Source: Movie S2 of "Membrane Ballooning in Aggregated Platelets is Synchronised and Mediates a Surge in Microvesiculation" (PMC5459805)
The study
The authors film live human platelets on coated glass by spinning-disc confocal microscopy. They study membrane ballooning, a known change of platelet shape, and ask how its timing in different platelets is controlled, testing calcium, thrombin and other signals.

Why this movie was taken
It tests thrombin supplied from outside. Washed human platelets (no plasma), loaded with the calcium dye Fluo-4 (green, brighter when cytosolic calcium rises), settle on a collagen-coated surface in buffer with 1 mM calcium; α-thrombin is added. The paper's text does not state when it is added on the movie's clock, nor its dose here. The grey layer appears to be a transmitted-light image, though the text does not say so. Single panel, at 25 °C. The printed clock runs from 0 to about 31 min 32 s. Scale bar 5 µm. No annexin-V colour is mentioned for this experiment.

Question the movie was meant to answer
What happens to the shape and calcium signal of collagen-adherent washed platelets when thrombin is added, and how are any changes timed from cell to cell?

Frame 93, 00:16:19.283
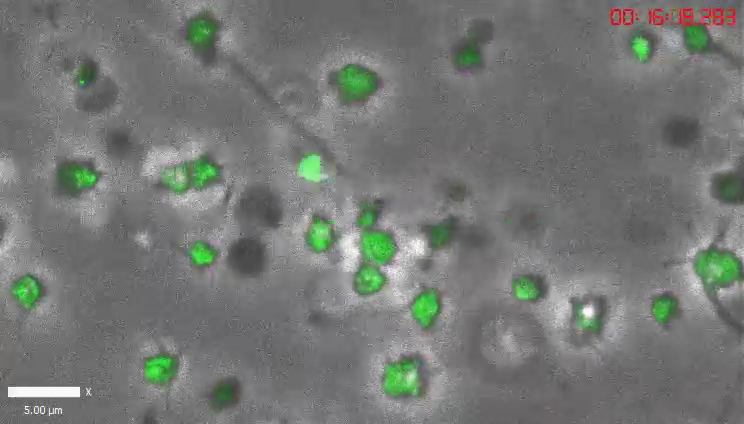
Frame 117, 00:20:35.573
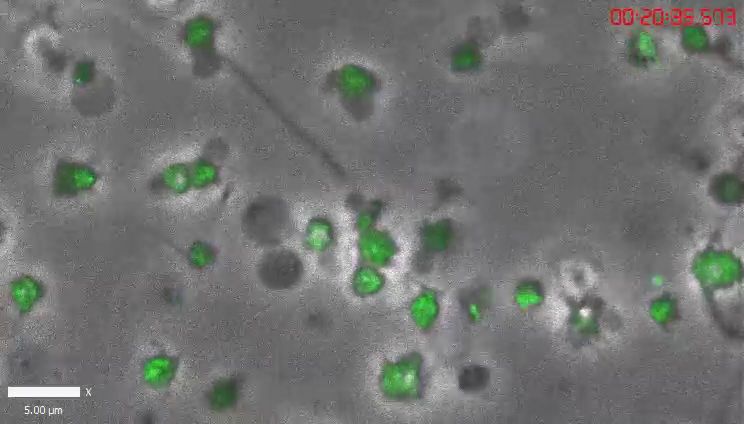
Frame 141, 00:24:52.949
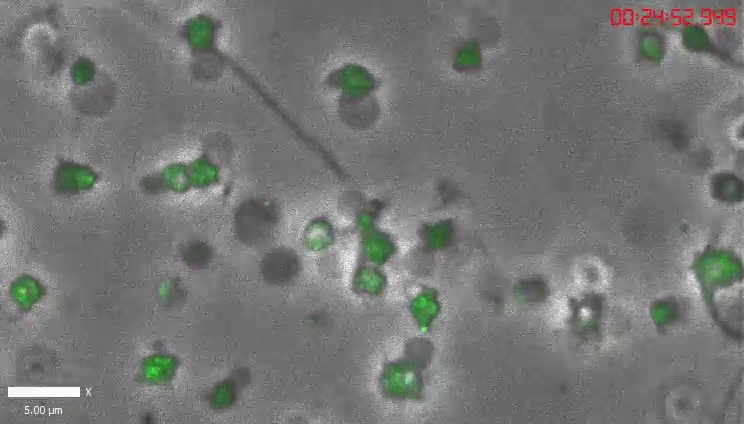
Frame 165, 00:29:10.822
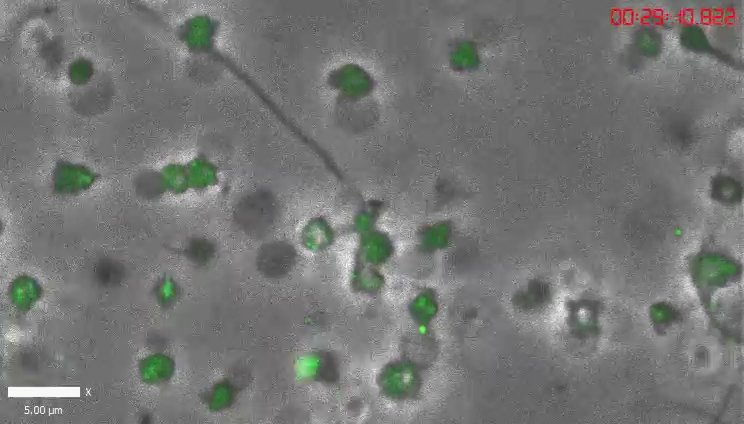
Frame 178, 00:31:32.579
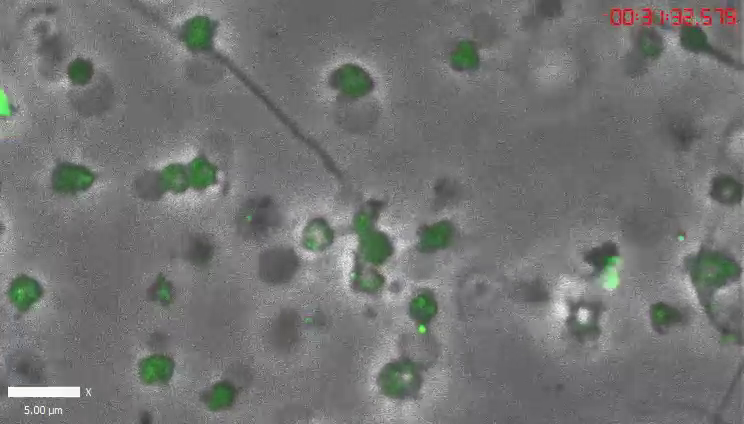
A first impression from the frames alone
Attached lobes grow paler after they stop enlarging, while free discs in the same field stay dark. Seen: the top-left lobe is a dark disc at about 13-15 min, reaches its size by about 16 min, and is much closer to background grey by 24-31 min without clear further growth. The isolated discs keep strong contrast over the same period, so a field-wide focus or lamp change is a weaker explanation. Known: transmitted-light contrast depends on cytoplasmic protein content. Inference: dilution by swelling should stop when growth stops, so later paling suggests the lobe membrane became leaky and lost macromolecules. Swelling and permeabilisation would then be separate steps, and the free discs would still be sealed. A height difference between lobes and discs could imitate this.

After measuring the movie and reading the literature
Most paling platelet balloons are still swelling
Balloons on these platelets do turn paler, but all six that could be measured also ended up larger, and in four of the six the paling matched fixed contents spread over a larger area, so a separate late leak is not needed for those, while one balloon paled more than its growth explains.

Platelets activated on collagen push out rounded membrane balloons. The first reader saw attached lobes turn pale after they seemed to stop growing, while two free discs stayed dark, and proposed that the lobes became leaky: swelling first, permeabilisation later.

What cannot be tested comes first. There is no tracer, z-stack or protein tag, the other three movies have no grey layer, and the link between contrast and content is assumed. The evidence is also not unanimous.

The paling is real in six of six lobes that could be fitted, but all six also end larger than they began. The top-left lobe, the first reader's main example, grows from 18.6 to 24.0 pixels in radius, with about 12% of area gained after 18 min. So the premise that growth had ended is wrong there, although late growth is slow.

If content is fixed, contrast times radius squared should stay constant; if it leaks, the product should fall. It shows no net fall in four of six lobes. I then faded the real lobes in the pixels as a positive control. In two of three lobes tested this worked: top-left changed by -3±4% untouched and by -14, -24 and -33% with injected losses of 10, 20 and 30%; top-centre changed by -2±7% untouched and by -11, -21 and -31%. The lower-centre lobe failed to respond, so it carries no weight.

One lobe, above the doublet, counts against dilution alone. Its product falls by about 30%. The fall is early and then flat, and it lies in its body's bright halo, so focus, halo or leak could each explain it. In the top-left lobe after 18 min, contrast falls slightly faster than dilution predicts, within error. A first, noisier fit also suggested declines of 10-20%.

The free discs remain darker, but both fade by about 1% per minute. They drifted into the field and their origin is unknown, so they are weak evidence about sealing. Background is steady and fixed bodies show no common fade.

The best explanation for most lobes is fixed content spread over a growing area. This agrees with the published account of ballooning as salt and water entry (PMC6012506), though flattening would look the same. Figure 3A-i of the source paper shows pale lobes beside dark discs without comment; Figures 4, 6 and 7 do not address it. A separate leak step is not supported in the two lobes where the test had power, and not excluded elsewhere.

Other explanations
Late loss of macromolecules as the main cause (about 10%): predicts falling C·R² with R fixed. Not seen in top-left (-3±4%) or top-centre (-2±7%). The lobe above the doublet fits it best, but its fall comes early (frames 124-140), when the fit lies closest to the bright halo of its body, and it is flat afterwards. Leak balanced by inflow from the body is untested.
Height or focus change of lobes (about 10%): the top-left and top-centre edges stay sharp (fit width 1.2-1.8 px during paling) and fixed bodies do not fade together, but no z-stack exists, so lobe-specific height is untested.
Lamp, display or compression change (about 5%): background flat from frame 67, but the free discs fade about 1% per min and part of the lobe fading could be shared.
Flattening without volume gain also keeps C·R² constant and is not separated from water entry; it needs no leak.
Free discs as sealed controls: weak; they drift in at about frames 92-100 and their origin is unknown.

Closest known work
Nearest: PMC6012506 (opened, passages), AQP1 and platelet procoagulant membrane dynamics. Same: ballooning as salt then water entry with internal hydrostatic pressure and irreversible ballooning, which predicts dilution as balloons grow. Different: no contrast-against-area measurement in single balloons in the passages read. Left as new: only that small measurement, in 6 lobes of one movie, which confirms an expectation.
PMC12293194 (opened, passages): review; procoagulant platelets share hallmarks with cell death ending in loss of membrane integrity, but generally without full lysis. Late leakiness is thus an existing idea.
PMC3877565 (opened): chloride channels in platelet death; the search for swelling, balloon, integrity and leak terms found no match.
PMC7526686 (search listing only): optical diffraction tomography of mouse platelets, a suitable method; not opened.

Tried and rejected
A first edge-maximising fit gave larger lobes with paling too, but with C·R² declines of roughly 10-20% in top-left and top-centre; it was replaced by a least-squares disc model because its radius was noisier, and the disagreement is kept as evidence against. Lower-centre was dropped as evidence after its positive control failed, and the lobe left of the doublet because its fit jumped (R 17.1, 6.4, 16.4). Green signal as a leak marker: at or near background in both lobes and both free discs measured, from frame 90 on, so uninformative. In Movie S1 balloons visibly keep some Fluo-4 to the end, but in plasma and not quantified.

